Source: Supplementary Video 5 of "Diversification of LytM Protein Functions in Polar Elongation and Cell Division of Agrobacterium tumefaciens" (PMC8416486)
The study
The authors delete or deplete LytM-domain proteins, some predicted to be cell wall enzymes and others regulators of such enzymes, and film how the bacteria grow and divide. Wild-type A. tumefaciens is a rod that elongates from one pole and divides near mid-cell.

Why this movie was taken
It follows a strain with the amiC gene deleted. AmiC is an amidase, an enzyme that cuts the peptidoglycan cell wall; in other bacteria, amidases are controlled by proteins such as EnvC. The strain is compared with wild type and with other mutants filmed in the same way. Single-panel differential interference contrast (DIC) view, with no fluorescent marker; grey levels show relief, not a protein. Cells lie on a 1.25% LB agarose pad at room temperature (about 23 °C). One image every 5 min, 121 frames, about 10 h; the printed clock runs from 00:00:00 to 00:10:00, apparently days:hours:minutes. Scale bar 2 µm.

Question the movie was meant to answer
How do cells without AmiC look, grow and divide over time, and what form do their microcolonies take?

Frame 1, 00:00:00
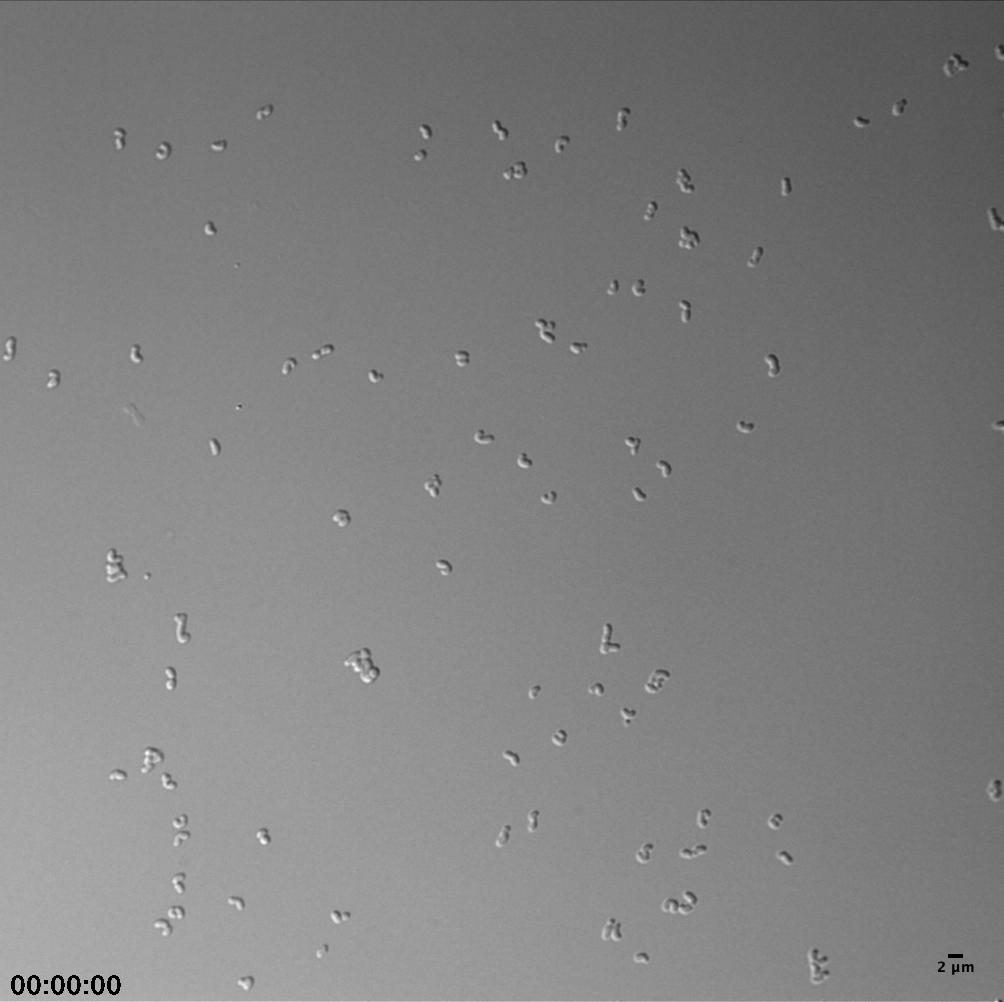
These are *Agrobacterium tumefaciens* cells lacking AmiC, and they start the movie already misshapen. From the background, wild-type cells are rods that insert new wall at one pole and divide near mid-cell. To separate daughters, a rod must build septal peptidoglycan between them and cut the wall that still links them. In *E. coli*, amidases do this by clipping stem peptides from the glycan strands, and EnvC, a LytM-domain protein, helps switch some of them on at the septum; daughters stay chained when several amidases are missing, but losing AmiC alone has little effect (PMC5533458). In *Sinorhizobium meliloti*, a closer relative, cells without AmiC do not chain at all; they become curved, and their envelope is weak in LB (PMC7822825). The movie therefore tests two roles in *A. tumefaciens*: separating daughters and keeping rods straight.

Some cells are still simple short rods, roughly 2–3 µm long, but many are curved or hooked, pinched into two lobes, or joined in V-, Y- and L-shaped groups of three or more. Wild-type cells filmed in the same way start as nearly all single, fairly straight rods. The mutant forms could be daughters that constrict but stay attached, curved cells that have not finished dividing, or cells with misplaced growth poles. DIC relief shows only outlines, so I cannot tell whether the lobes share cytoplasm, are linked by wall, or merely touch. One faint rod-shaped ghost shows that at least one cell had probably lysed before filming began. The cells are sparse, so later frames can show which groups arise by growth.

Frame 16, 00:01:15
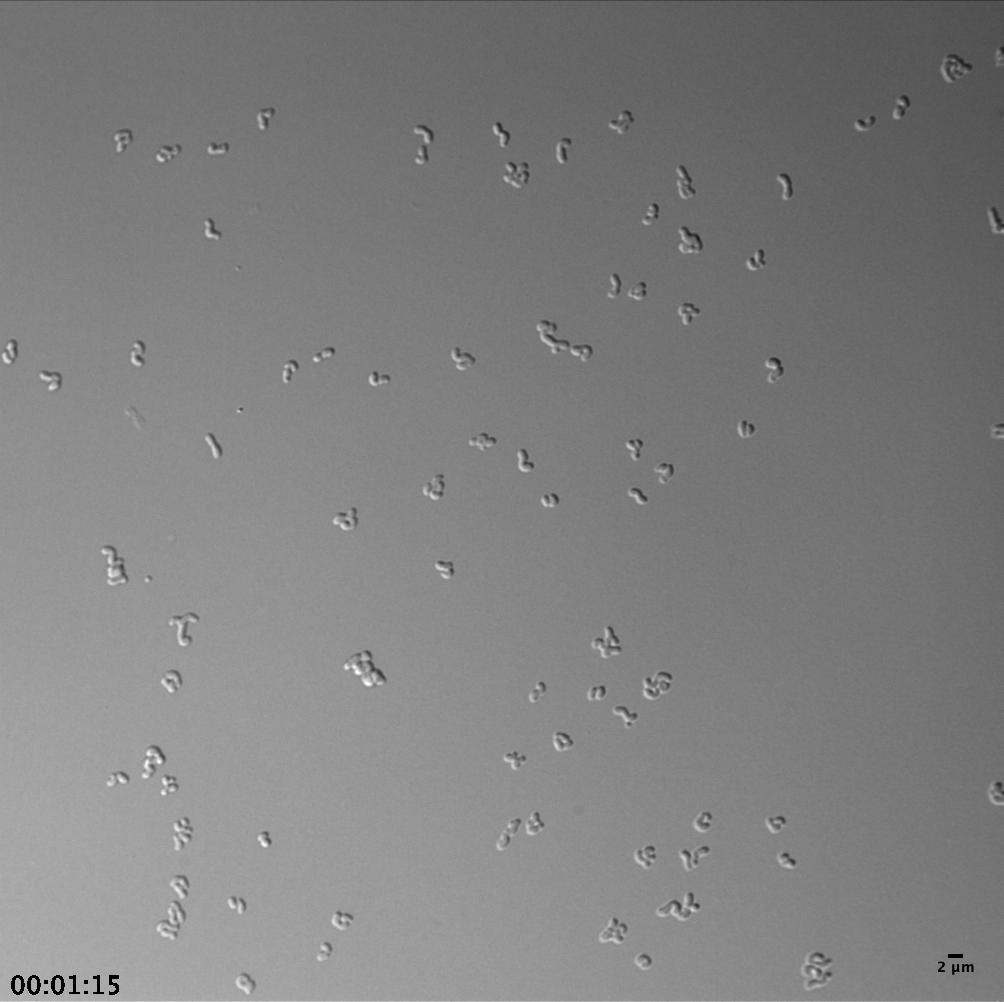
The cells keep growing, and bent cells build branched groups where they lie: two become small crosses, an L-shaped group becomes a four-armed star, and a hooked rod becomes a T by about 50 min. A few rods simply lengthen, so elongation still works, and several bend as they do so. The area covered by cells rises by about a third in this 75 min. Some neighbours have also grown into contact, so not every larger group is one lineage.

In the crosses, the new lobes flank the middle of the original cell rather than extending its tips. That is where division makes new poles, and wild-type *A. tumefaciens* grows from the new pole after dividing (PMC5553026). Wild-type cells filmed on the same kind of pad also push new poles out beside the division site, and briefly form Ys and Ts; their straight daughters then slide past each other into parallel rows. So the place where the mutant's lobes emerge looks normal. What differs is that the lobes are short and curved and splay outward instead of lining up. Attachment at an uncut septum could stop them sliding, but curvature alone might do so too, and a misplaced growth zone in an undivided cell could look the same in DIC.

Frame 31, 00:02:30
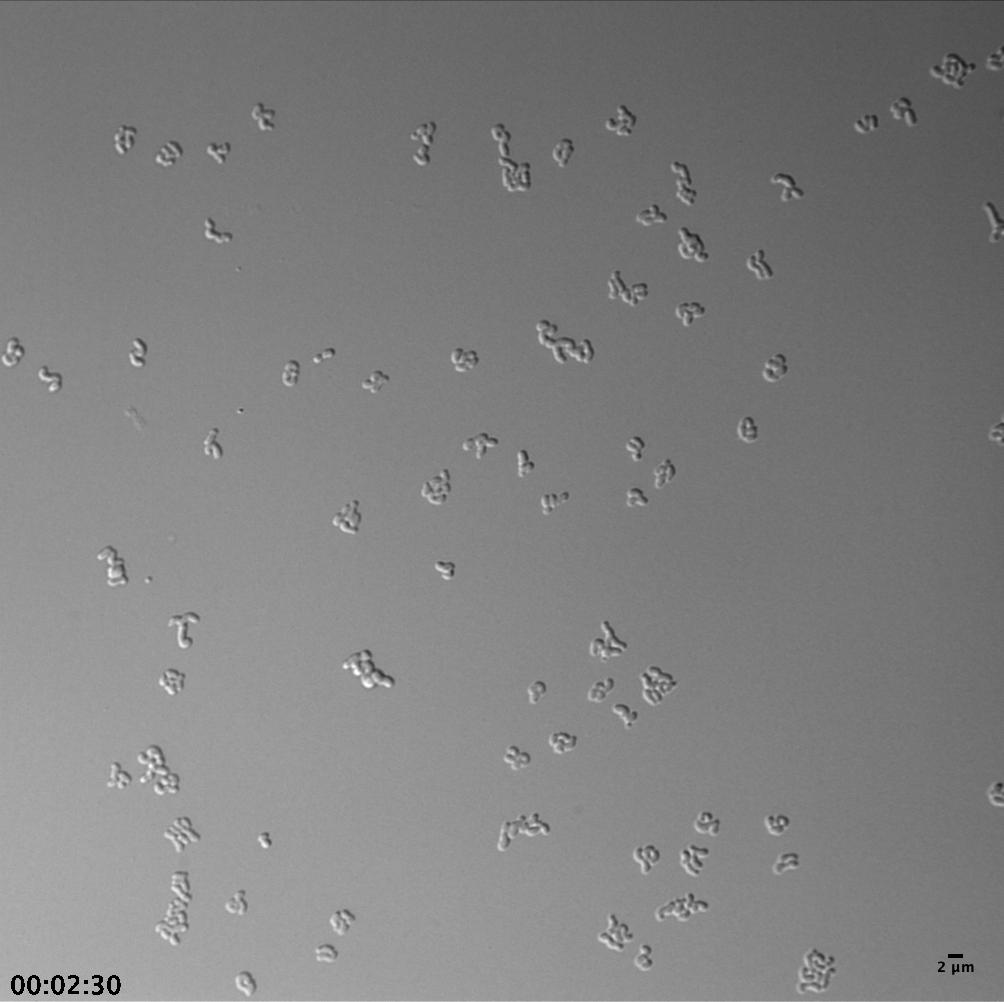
Cells that looked like normal rods now take on the branched form, so growth on the pad creates this shape and clumping during culture or spotting cannot explain it all. An isolated straight rod lengthens, pinches near its middle at about 01:45, folds at the pinch by 02:00, and then sends a new arm out from that point, becoming a Y by 02:30. A longer rod first curves, then folds and forks in the same way. Constriction thus comes before the side arm, so the arm is probably a new pole made by division rather than a branch of an undivided cell. Wild-type rods also fold and grow from the division site, so the Y does not by itself show failed separation.

Other groups thicken into rosettes or sets of short lobes lying side by side, as curved or attached sisters folding against each other would do. I see no convincing release; one doublet extends a small round lobe that seems to stand slightly apart, but it stays beside the group. Elsewhere, separate groups grow into contact, so some larger clusters mix lineages. Growth is uneven: the T-shaped group now enlarges slowly and a few small doublets barely change, perhaps because they are stalled or damaged.

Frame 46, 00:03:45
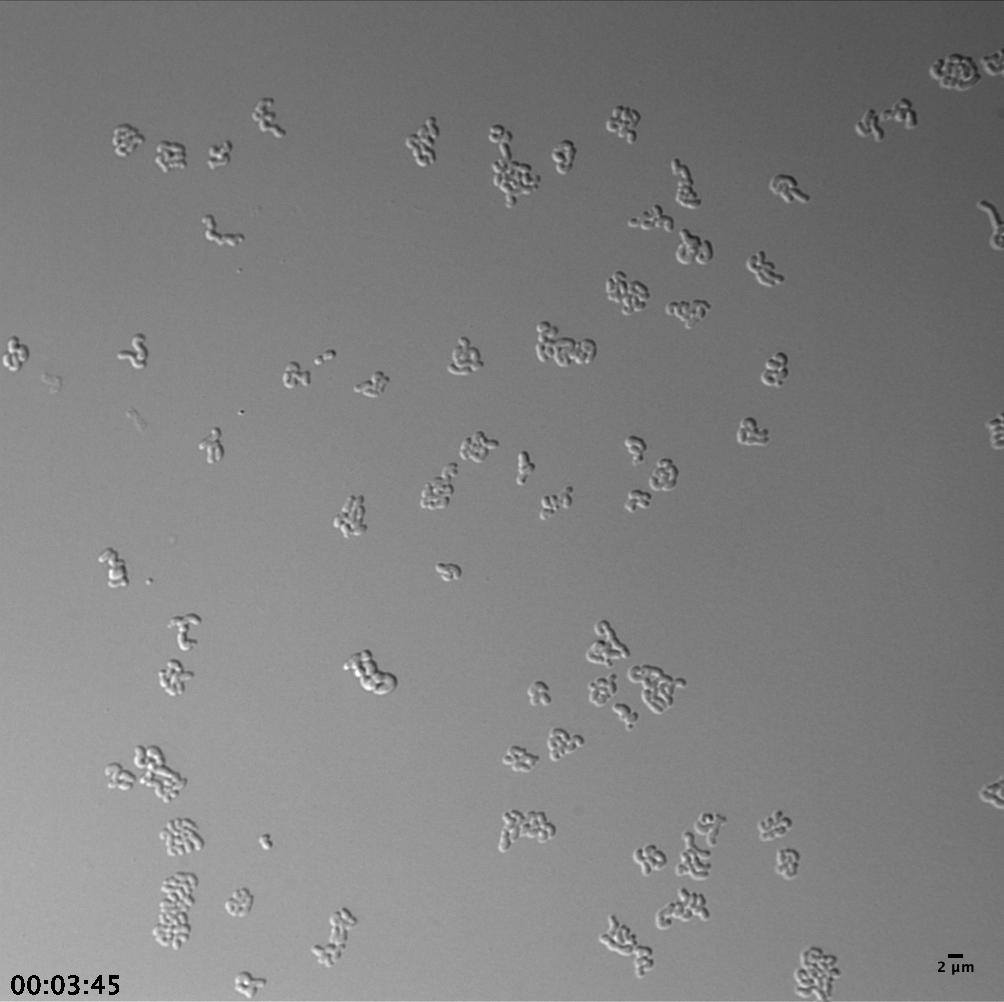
Growth continues, and now the envelope itself fails in at least one cell. An isolated S-shaped cell keeps its relief at 03:00 and is a faint, flattened husk in the same place at 03:05. Its neighbours stay sharp, so it probably lysed, losing the dense cytoplasm that gives DIC contrast. The whole S empties in one five-minute step, pinched end included, so despite its lobed outline it was probably still one cytoplasm. In one large group, an end arm broadens into a smooth, curled bulge, and two lobes of another group, toward the upper right, also swell, perhaps where weakened wall yields to turgor. In *S. meliloti*, loss of AmiC also weakens the envelope and enlarges cells in LB, the medium used here (PMC7822825), but these few cases do not prove the same cause.

Most groups add short lobes around their edges, and the covered area again rises by about a third. One near the bottom packs into a broad rosette, while a compact doublet sends out an arm. New growth fills and widens each cluster, with no clear departure of daughters. The T-shaped group grows only slowly and a small doublet remains unchanged, supporting a stall in the latter.

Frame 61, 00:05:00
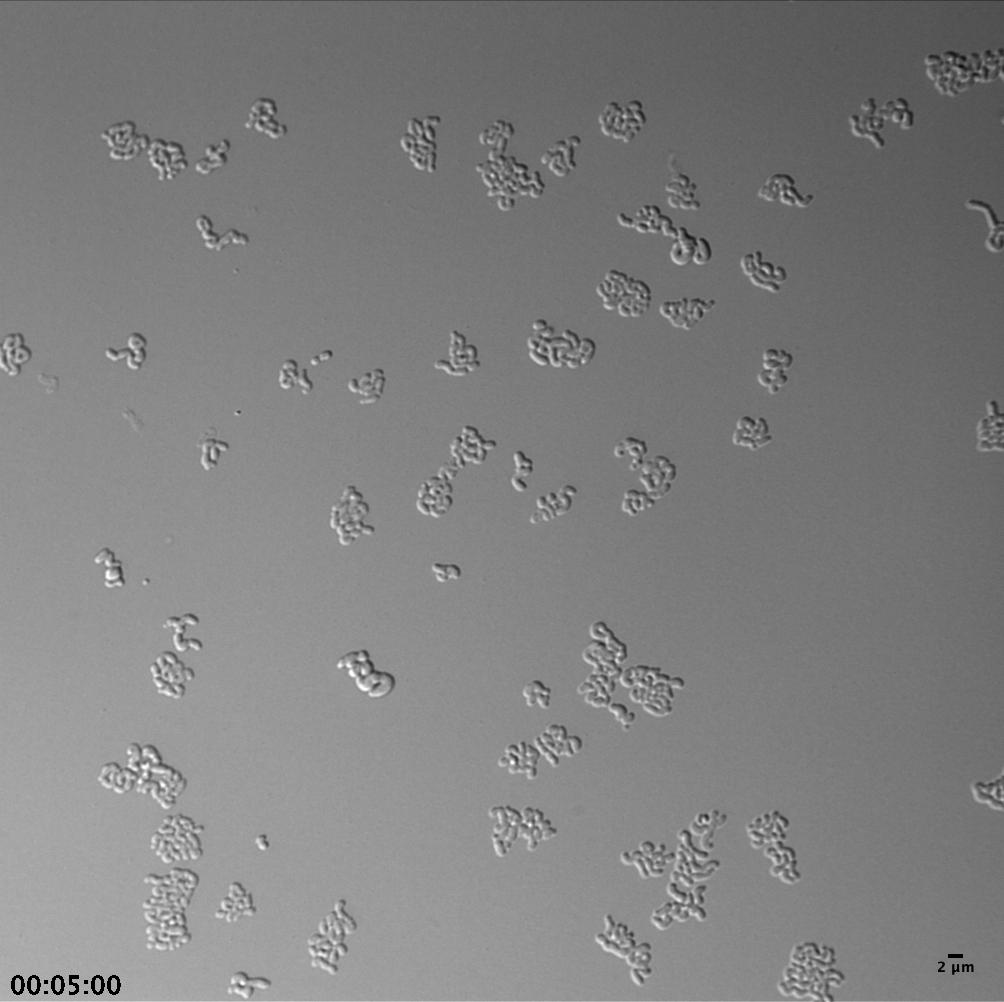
Lysis now shows that at least some touching lobes are separately sealed. In one elongated group, the kinked outer arm collapses to a faint ghost between 03:50 and 03:55, yet the lobes at its base keep their relief and add new ones by 05:00. The straight rod that pinched, folded and became a Y now loses one of its halves: between 04:20 and 04:25 its round end lobe and a small lobe at the junction fade together, while the parallel rods of the other half stay sharp. The faded parts look like the two ends of one daughter, and its sister survives. Had the halves shared cytoplasm, one rupture should have emptied both. So cytokinesis had probably sealed the membrane between these daughters even without AmiC, which weakens the single-undivided-cell explanation for these groups. It does not show whether uncut wall still held them together, because separated sisters lying in contact would look the same.

Elsewhere, most groups add lobes at their margins and widen, and several neighbouring groups grow into contact, including a trio that becomes one arc. The group with the swollen end lobe stays intact, so bulging has not led to rupture here. A small isolated doublet still does not grow.

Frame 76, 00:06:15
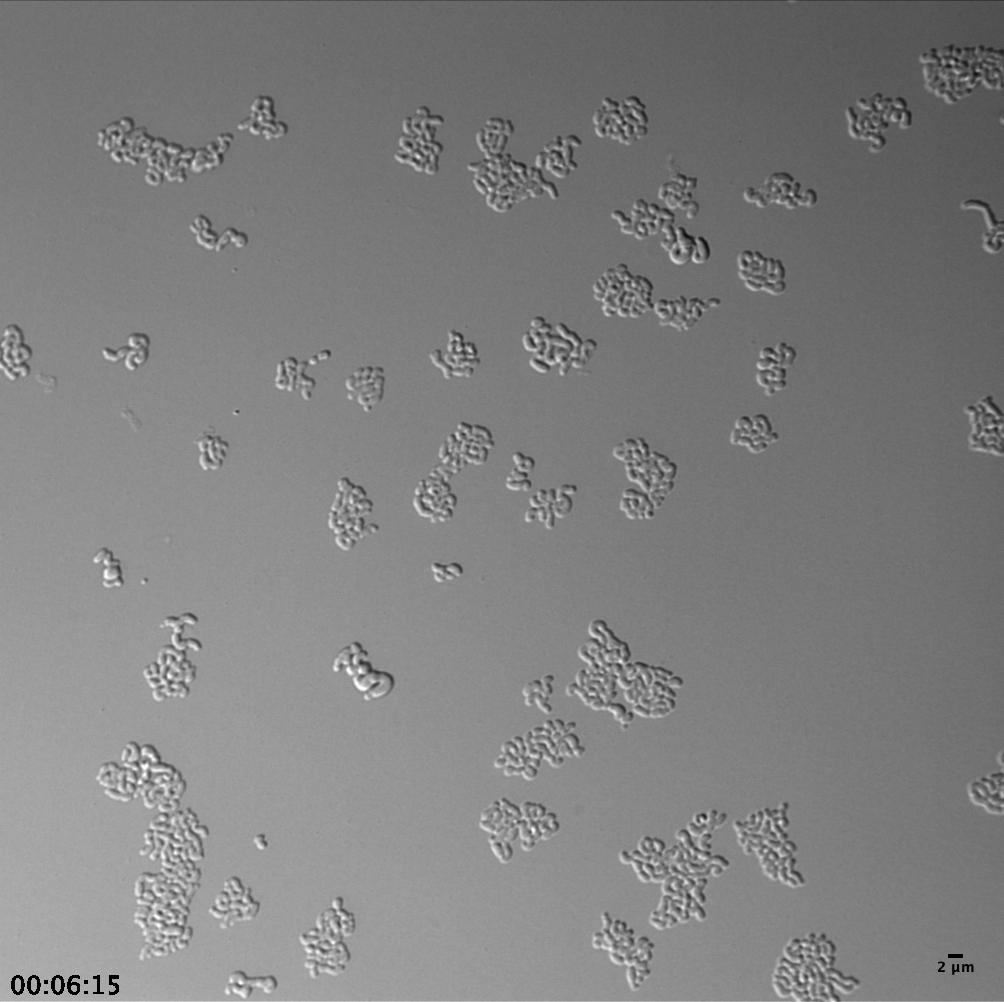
Continued growth in place now turns separate branched groups into larger, lumpy masses. At the upper left, two rosettes and then a small neighbour grow into one continuous arc, and a column of groups at the lower left closes its gaps. These masses are therefore joined lineages. Smaller groups still make new lobes themselves: a short doublet becomes four-lobed, and a stack of parallel rods fills into a block. No daughters clearly leave, but wild-type daughters on a pad also stay beside each other, so clustering alone does not measure separation. The irregular, lobed outline is the better sign of the mutant: wild-type microcolonies are smoother patches of aligned rods.

Between 05:20 and 05:25, an end lobe of one large group loses its relief and leaves faint remnants while the adjoining lobes stay sharp and keep growing. This probable lysis again suggests that sealed compartments sit within the groups. The group with the swollen lobe also starts to grow new lobes, both beside the bulge and at its other end, though its area rises by less than a fifth while the whole field gains over a quarter. Swelling has therefore not stopped growth in its neighbours within that group. Several small groups stay nearly unchanged, probably because their cells are stalled or damaged rather than starved, because nearby groups still grow.

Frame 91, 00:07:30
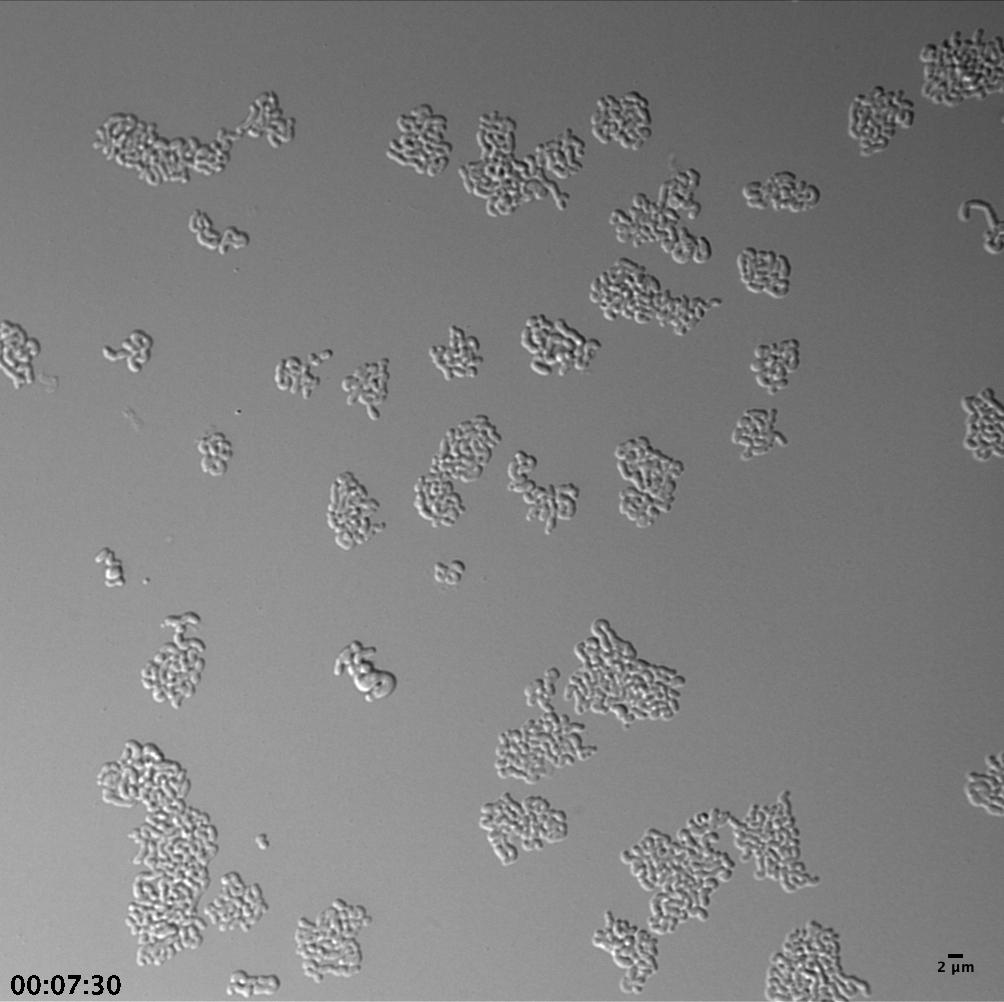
Dividing cells now fill the gaps within and between their groups, so branched clusters become compact, knobbly microcolonies, and the covered area rises by just over a quarter. A large three-armed group below the centre closes the notches between its arms into a nearly solid triangle. Each lobe probably still grows but, hemmed in by its neighbours, can push only into free space, folding the group inward or widening its edge. Contact continues too: the rosette and its elongated neighbour at upper centre-right become one mass, and two large groups at lower right meet. These masses therefore again mix lineages.

One small, slow group goes from three lobes to four, so some slow groups are delayed rather than dead. The two swollen lobes in the upper-right group persist, while smaller lobes form beside them; swelling need not end quickly in lysis, but these two do not visibly divide either. At the right edge, a cell's smooth arm keeps lengthening without a visible constriction and now bends back into a hook. An arm that grows longer on one flank than the other would curl in this way, so loss of AmiC may bend the growing wall as well as affect division. I see no clear new lysis and no convincing release of daughters.

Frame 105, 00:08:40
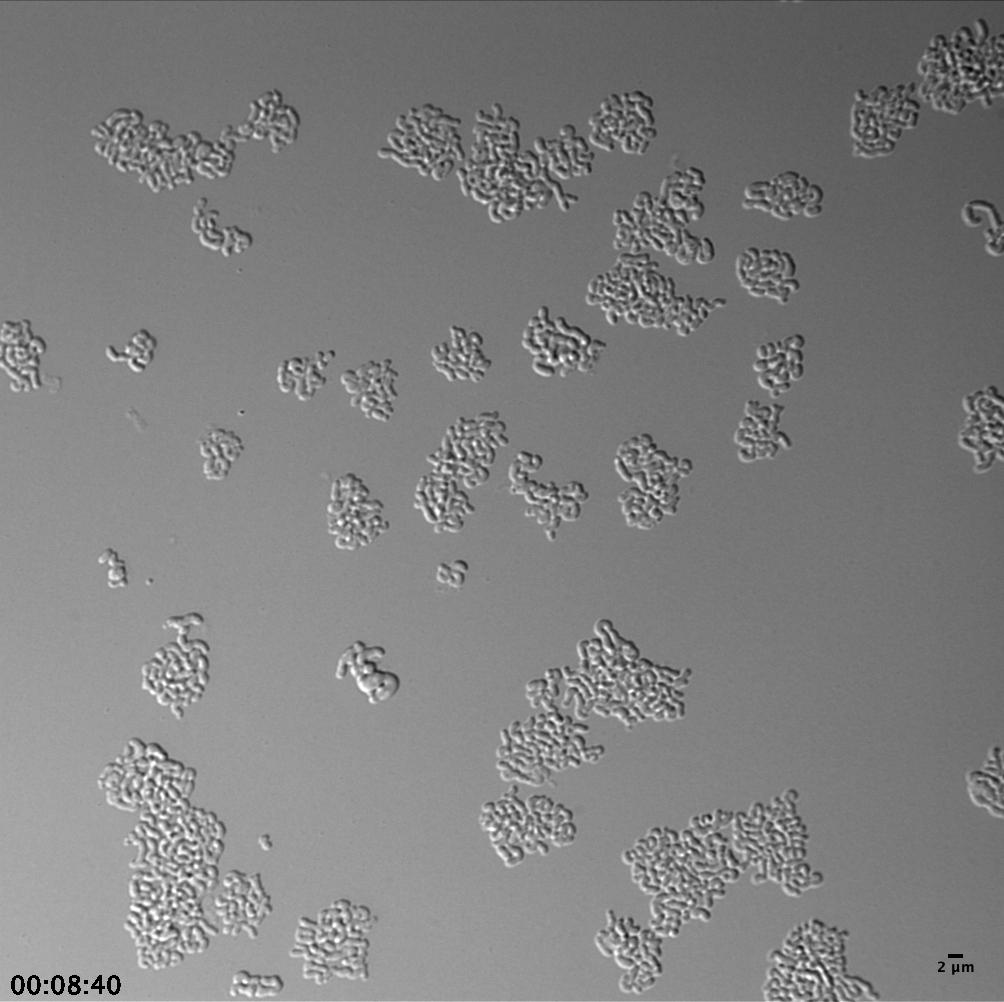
The cells keep elongating and constricting, but their colonies are now packed and visible expansion begins to slow: the covered area gains about a sixth in this interval, against just over a quarter in the previous one. What expansion there is comes mostly from lobes at the margin. One rosette shows this well: rods along its edge lengthen side by side and fan outward until, between about 08:15 and 08:40, they reach the neighbouring multi-armed cluster. Elongation therefore still works without AmiC. In wild-type colonies, straight daughters slide into parallel rows; here short, curved and possibly attached cells have to crowd or push the whole group outward.

The triangular colony and the small group beside it close their gap with new lobes. Two larger colonies that touched only through a narrow tip now share a broad front, so lineages keep mixing by contact. Interior lobes also grow more crowded; whether they stack out of plane is unclear in DIC, and stacking would hide some growth.

The small four-lobed group and the group with the swollen lobe still enlarge, each by about a tenth; in the latter, two curved arms lengthen away from the bulge. The swollen cell holds its relief, so its envelope has probably not failed. I see no clear new lysis or release of daughters.

